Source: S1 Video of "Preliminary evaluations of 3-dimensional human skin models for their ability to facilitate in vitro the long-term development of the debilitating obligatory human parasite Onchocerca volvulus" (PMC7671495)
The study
The authors culture larvae of Onchocerca volvulus, the filarial nematode that causes river blindness, with engineered human skin and adipose tissue, and compare larval growth and motility with a 2-D culture over a feeder layer of human endothelial cells.

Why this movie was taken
It belongs to the tests of culturing larvae in direct contact with tissue. A stamp imprints a well into a dermal model (collagen type I gel with human dermal fibroblasts), and 15-day-old fourth-stage larvae (L4) are loaded into it. The movie is from early in this co-culture; the exact day is not given. It is a single light-microscopy view with no stated stain or fluorescent marker; the colours are not explained. A related still was imaged through the insert membrane and a thin collagen layer, which blurs it. The dark round bodies are not identified. Magnification, scale and frame interval are not stated.

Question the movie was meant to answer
Can larvae in the imprinted well be followed by light microscopy, and what movement, if any, do they show?

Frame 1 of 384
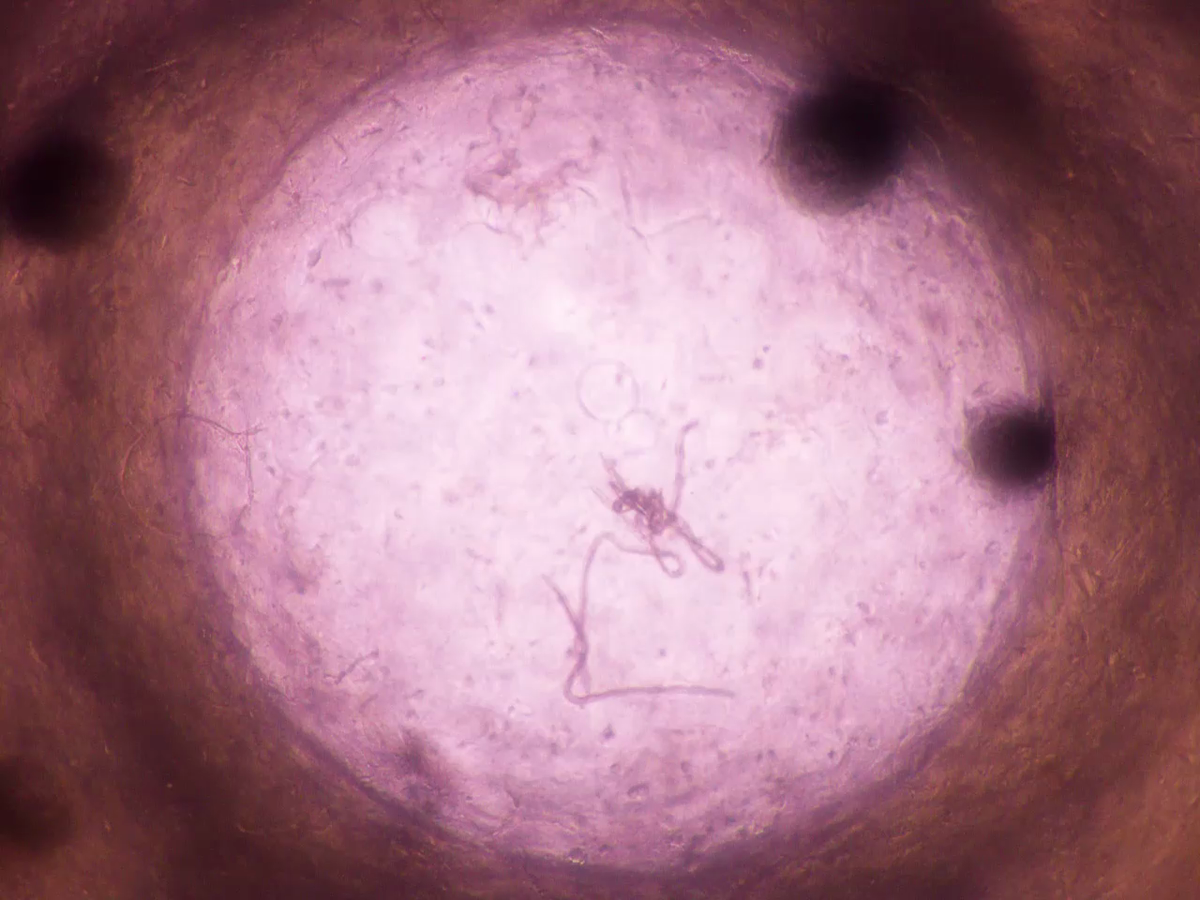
Fourth-stage *Onchocerca volvulus* larvae lie in a well pressed into living dermis-like tissue, where fibroblasts in collagen I give them a soft matrix and perhaps secreted factors. In the human host the infective larvae move into the dermis and subcutaneous tissue and moult there (PMC6353222), so the model restores some of the contact that a flat feeder layer lacks. A nematode moves by contracting longitudinal body-wall muscles, dorsal against ventral, around a pressurised body cavity inside a flexible, tough cuticle. The muscles bend the body, and travel requires those bends to push on something: fluid, matrix or neighbours. The movie probes whether the larvae still bend here, and whether bending carries them anywhere.

At the start, several larvae are knotted together near the middle of the well, with loops and free ends projecting. The knot blocks as much light as roughly four lengths of the sharply bent larva beside it, so it probably holds several bodies. Long, slender worms entangle readily (PMC10523214), but one frame cannot separate active coiling from passive entanglement, or live larvae from dead ones. A blurred dark patch near the well rim could be another group lying out of focus. The fainter threads near the rim could be out-of-focus larvae, cuticles or matrix fibres. The small elongated specks in the surrounding gel are probably fibroblasts. The well wall looks intact, with no clear sign of larvae burrowing into it.

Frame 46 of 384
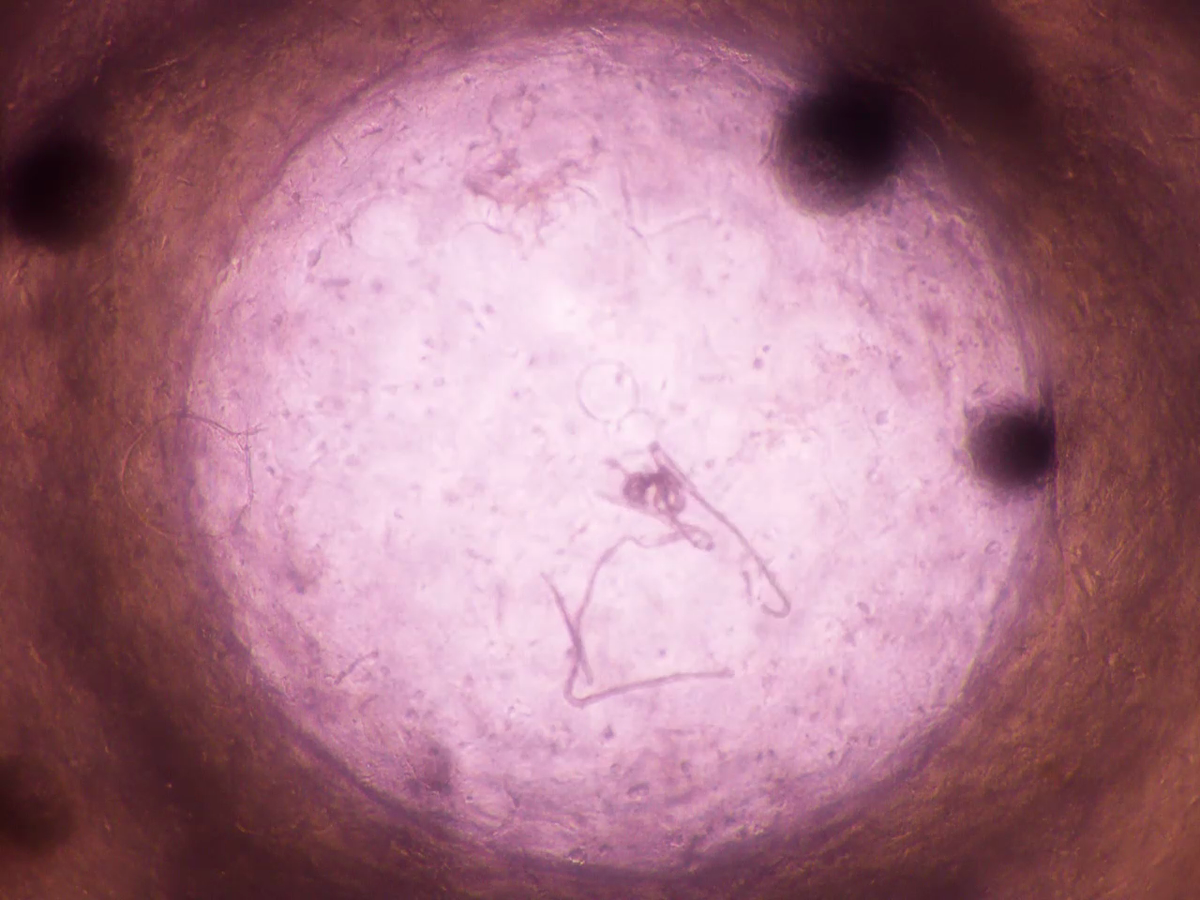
At least one larva is alive and actively bending: its body-wall muscles work against the pressurised body cavity to push a long, hooked length of body out of the knot. Early on the hairpin beside the knot is tight and partly folded on itself. It then lengthens away from the knot, bows and ends in an open hook. Over the same interval the opposite projection shortens and swings in against the knot. If both belong to one animal, it is probably sliding through the tangle, using its neighbours as something to push against.

The knot also rearranges its loops, so more than one larva may be moving, though one strong mover could drag the rest. The strand leading away from the knot shifts and straightens, perhaps pulled by it. The sharply bent larva holds its bend while its long arm tilts late, either a weak contraction or a passive tug. The blurred patch near the rim also keeps changing shape while the gel around it stays still, so a second group of larvae is probably moving there, out of focus. The well wall stays fixed, which argues against drift, and no larva has left the central area.

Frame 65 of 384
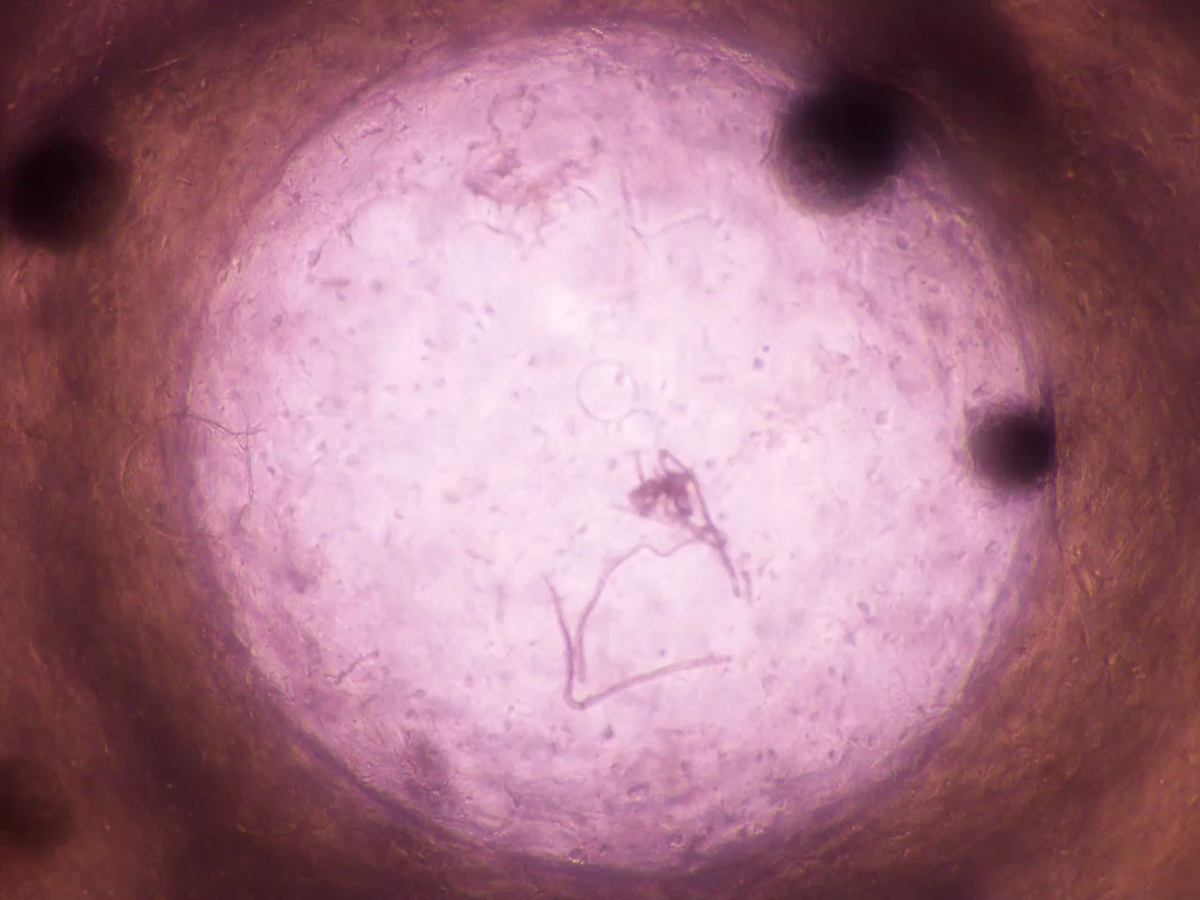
The active larva now reverses its reach: it draws the extended length back toward the knot and folds it, a change that needs alternating body-wall contraction rather than slow elastic recoil. It holds the long hook at first, then swings it inward and shortens it, until a compact, partly doubled limb lies along the knot's lower projection. Extension followed by withdrawal looks like probing or thrashing, with little net travel. Part of the shortening could be bending out of the focal plane.

The knot shifts slightly toward this limb and its loops tighten, while free ends now stand out on its far side. The strand leaving the knot gains a kink close to it, either its own local contraction or buckling as the knot pushes on it. Farther along, the strand separates from the short arm of the sharply bent larva, so the two probably touched rather than being entwined. That larva keeps its bend and only tilts its long arm a little, so any muscle activity there is weak.

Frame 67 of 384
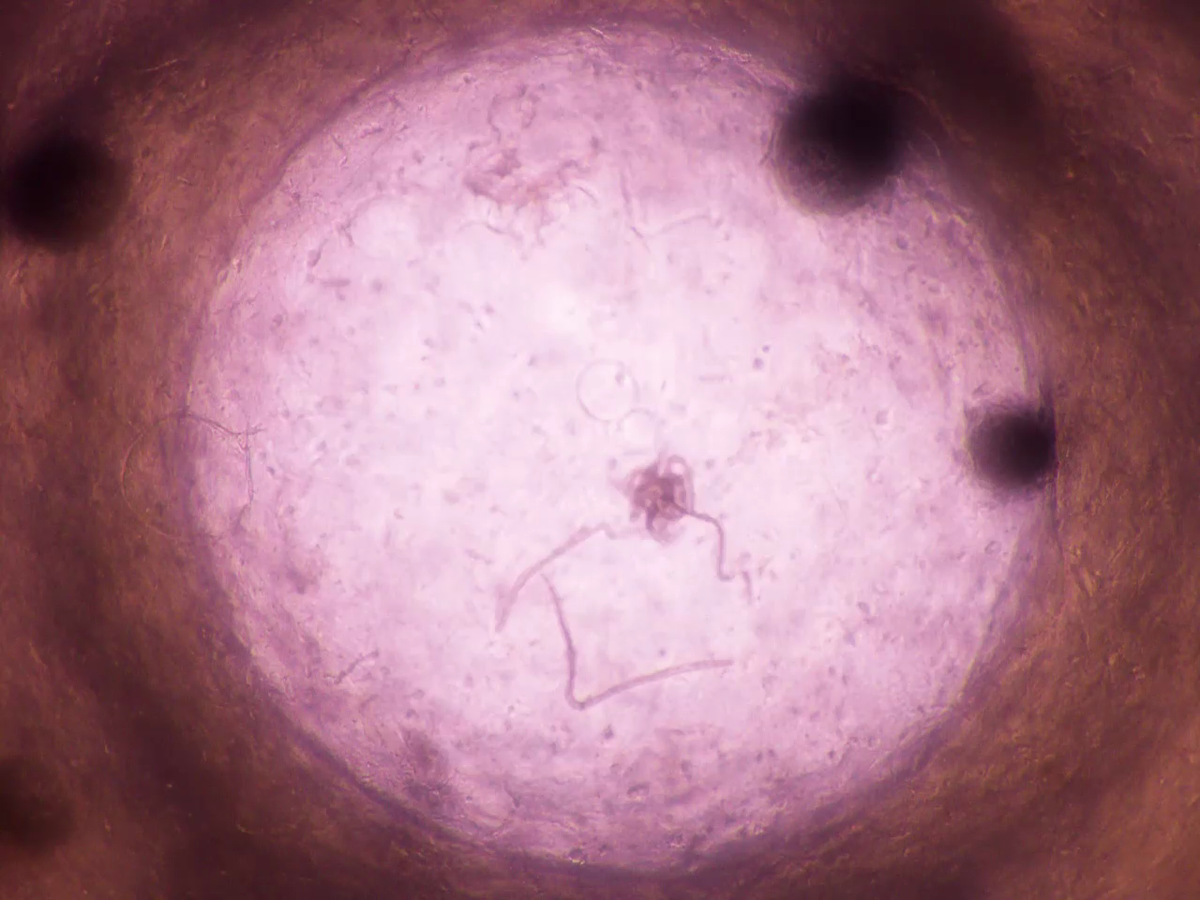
The tangle coils up abruptly. Between one recorded image and the next, the open loops and doubled limb are drawn into a compact ball, leaving one slender length of body bent in an S. Opposite bends along one body fit dorsal and ventral muscles contracting in different segments, so this looks like a vigorous coiling stroke. The recording refreshes only every third frame and its real interval is unknown, so the speed cannot be given.

The strand on the other side swings around the knot, and its free end crosses to the far side of the sharply bent larva's short arm. It keeps its kink and gentle curve, so the knot probably dragged it passively; it could be a sluggish larva or a shed cuticle. The bent larva hardly moves, so the two are not entwined and probably lie at different depths, and bulk fluid flow is unlikely. The short piece beside the limb's tip also stays put, so it was probably never part of that limb.

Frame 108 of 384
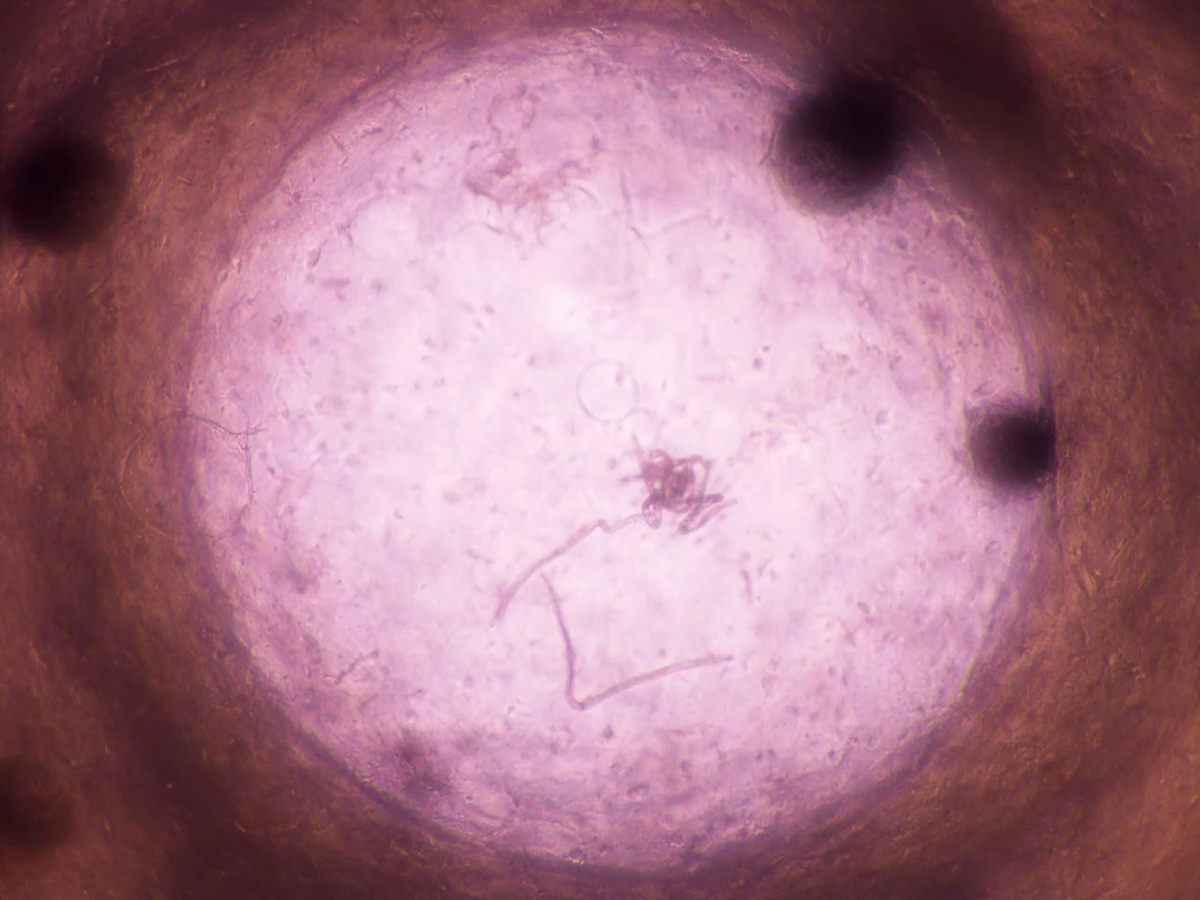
The active larva goes through another reach-and-withdraw cycle, so its body-wall muscles are still generating changing bends rather than holding one spasm. The S-shaped length first loses its deep bend, then straightens and bows away from the knot. It is drawn in late and folded into a narrow hairpin against the tangle. Meanwhile the compact ball loosens into separate loops, so the earlier tight coiling was transient. The loops change shape with little displacement of the knot. Fluid alone need not prevent travel, since the nematode *Caenorhabditis elegans* swims in liquid (PMC4277086); more likely, knotted bodies pull in different directions and largely cancel.

The short piece left behind where the limb's tip had been confirms that it was separate. The outlying strand keeps its kink and moves little; near the knot it looks pale and nearly hollow. Living larvae of this study also look pale between dark edges, so this appearance alone does not mark it as a shed cuticle. The sharply bent larva shows no clear movement over this interval, but its earlier tilt leaves open whether it is alive.

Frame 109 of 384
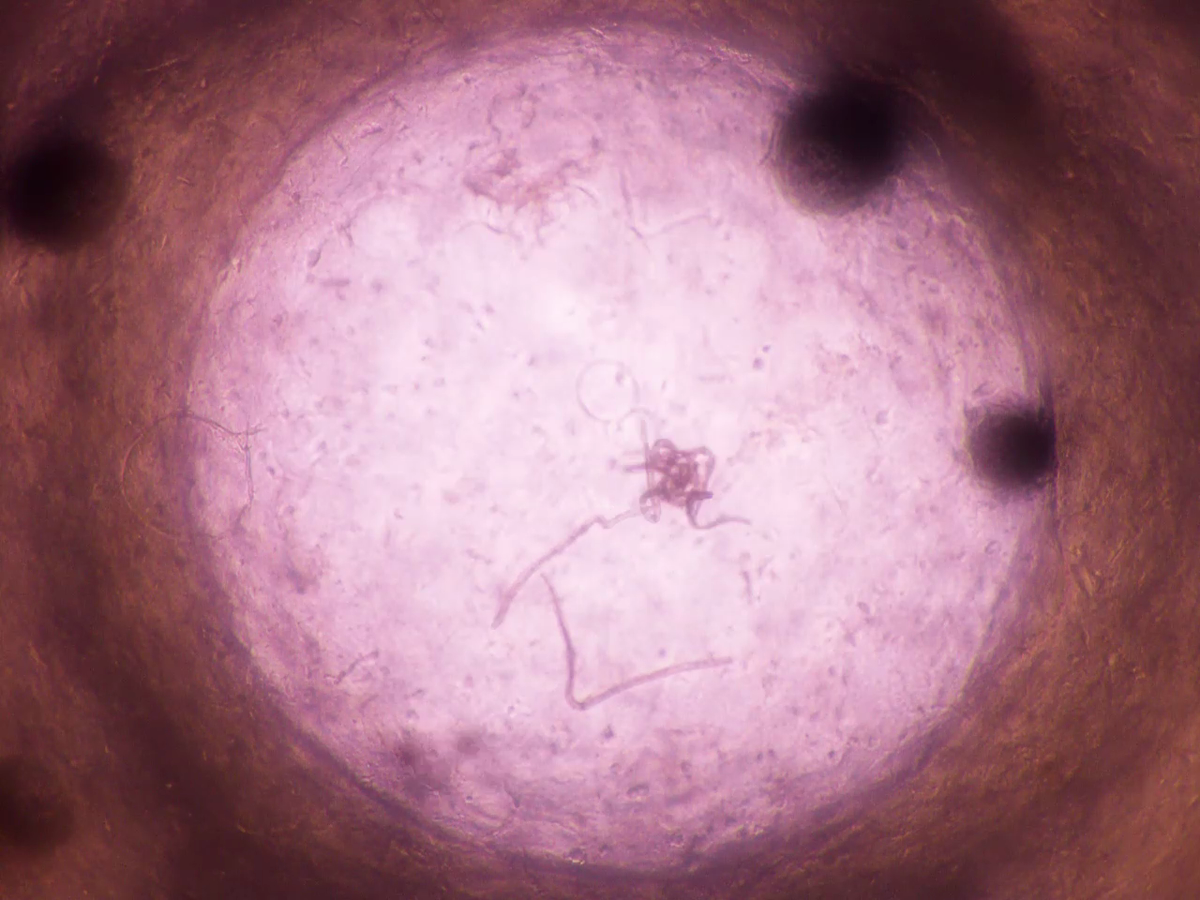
The active larva releases its hairpin: the folded limb is now a slender S-shaped length reaching out from the knot, with a strong bend at its base and a gentler opposite bend toward its tip. That fits muscle contraction easing on one side while the opposite side contracts in other segments. The knot opens into a squarer set of loops, and a projection on its far side stands out more clearly, through either sliding or a change in depth.

All this happens between two successive recorded images, as every change in this movie does, and the tangle's change here is not exceptional in size. The true speed is unknown because the recording interval is not given. The blurred patch near the well rim also changes, probably because the second, out-of-focus group of larvae is moving too.

The outlying strand and the sharply bent larva barely shift. The knot's rearrangement therefore does not pull noticeably on the strand this time.

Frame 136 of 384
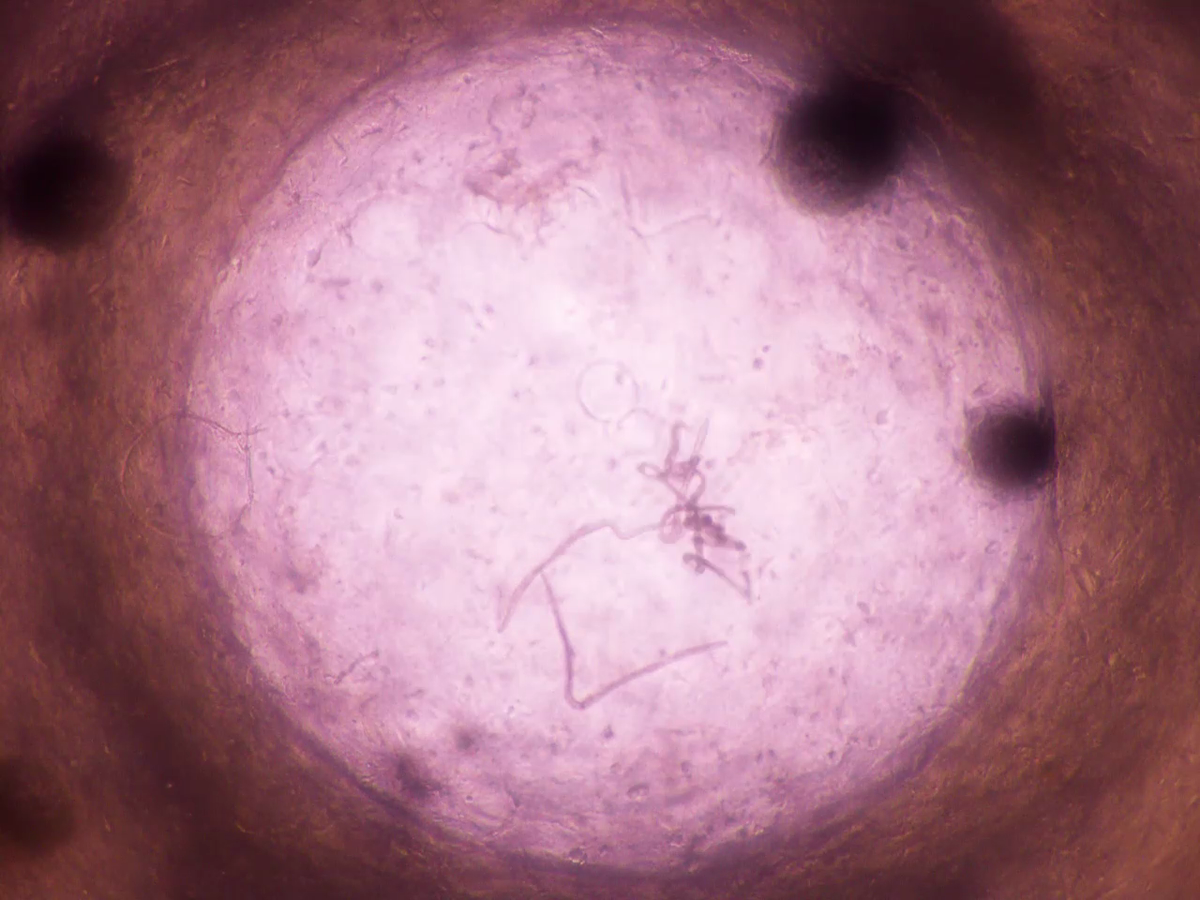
The active tangle now unfolds and spreads toward the reaching limb, the clearest displacement so far. The limb first straightens and extends from the knot until it reaches the short piece beyond its tip. A second loop then pushes out alongside it, and the knot draws into two clusters joined by a narrow waist. The upper loops open near the old site while a coiled mass shifts along the limb. Body-wall muscles probably slide coils past one another as bends change, but whether one larva or several drive this remains unclear. Local bending can therefore move part of the tangle, though not yet the whole group.

The outlying strand bows more and its near end follows the knot, which supports passive dragging. The sharply bent larva's long arm tilts slowly toward the tangle while its elbow stays put. This may be weak contraction or a push from stirred fluid.

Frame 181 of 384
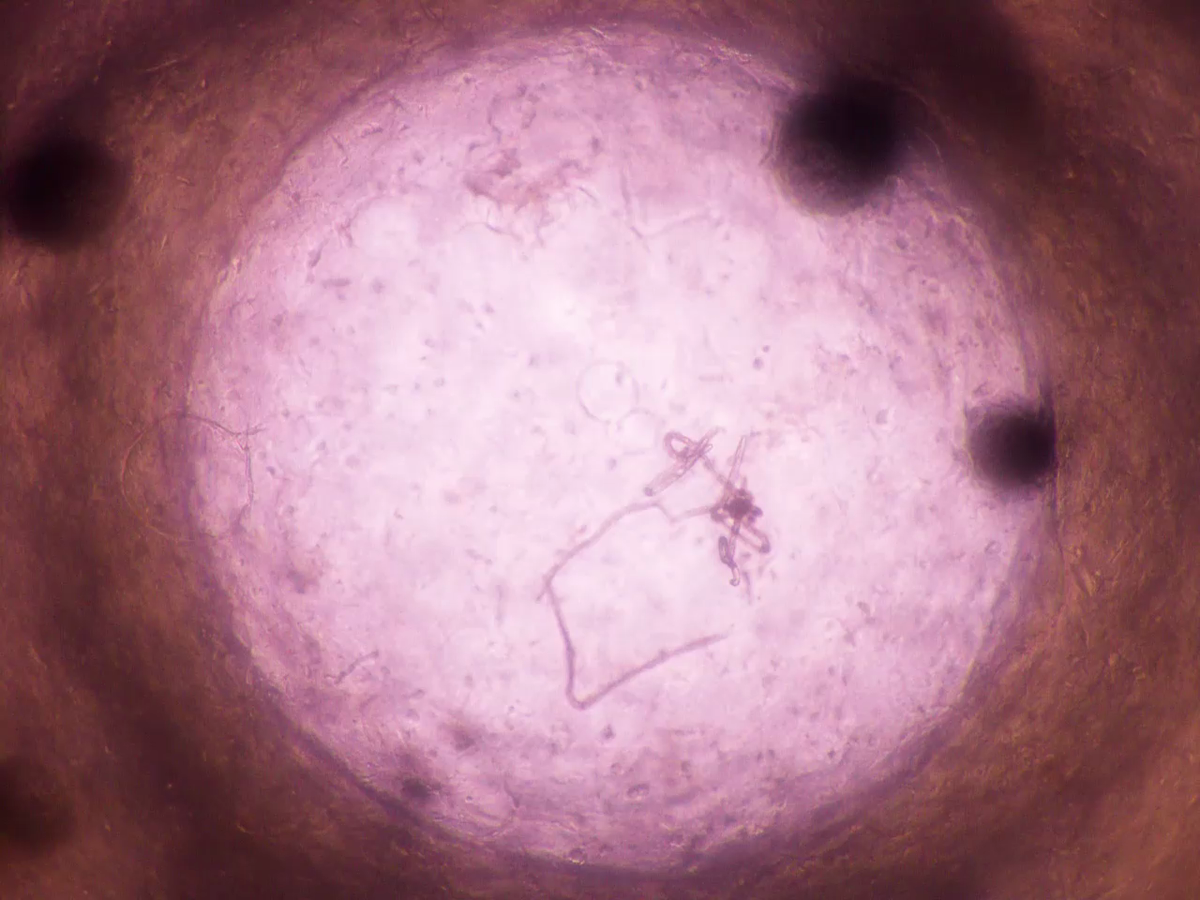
The active larva now tows part of its tangle sideways, so its bending yields a small net displacement rather than only reshaping. The reaching limb curls into a ring, straightens briefly at its tip, then twists up against the knot. Meanwhile the dense coil shifts away from the outlying strand.

The strand follows nearly lengthwise, keeping its kink, and its free end slides back to the tip of the bent larva's short arm. This is the clearest sign yet that it is snagged and hauled passively. The bent larva's elbow and long arm barely move, so the two still do not seem firmly attached.

The upper loops trail on a narrow link. They look angular and pale midway, then open into smoother curves. Motile larvae of this study also fold into tight hairpins and look pale between dark edges, so these loops are as likely to be living body as shed cuticle. The tangle still blocks as much light as four or five lengths of the bent larva, so it probably holds several bodies, though how many of them drive this movement remains unclear.

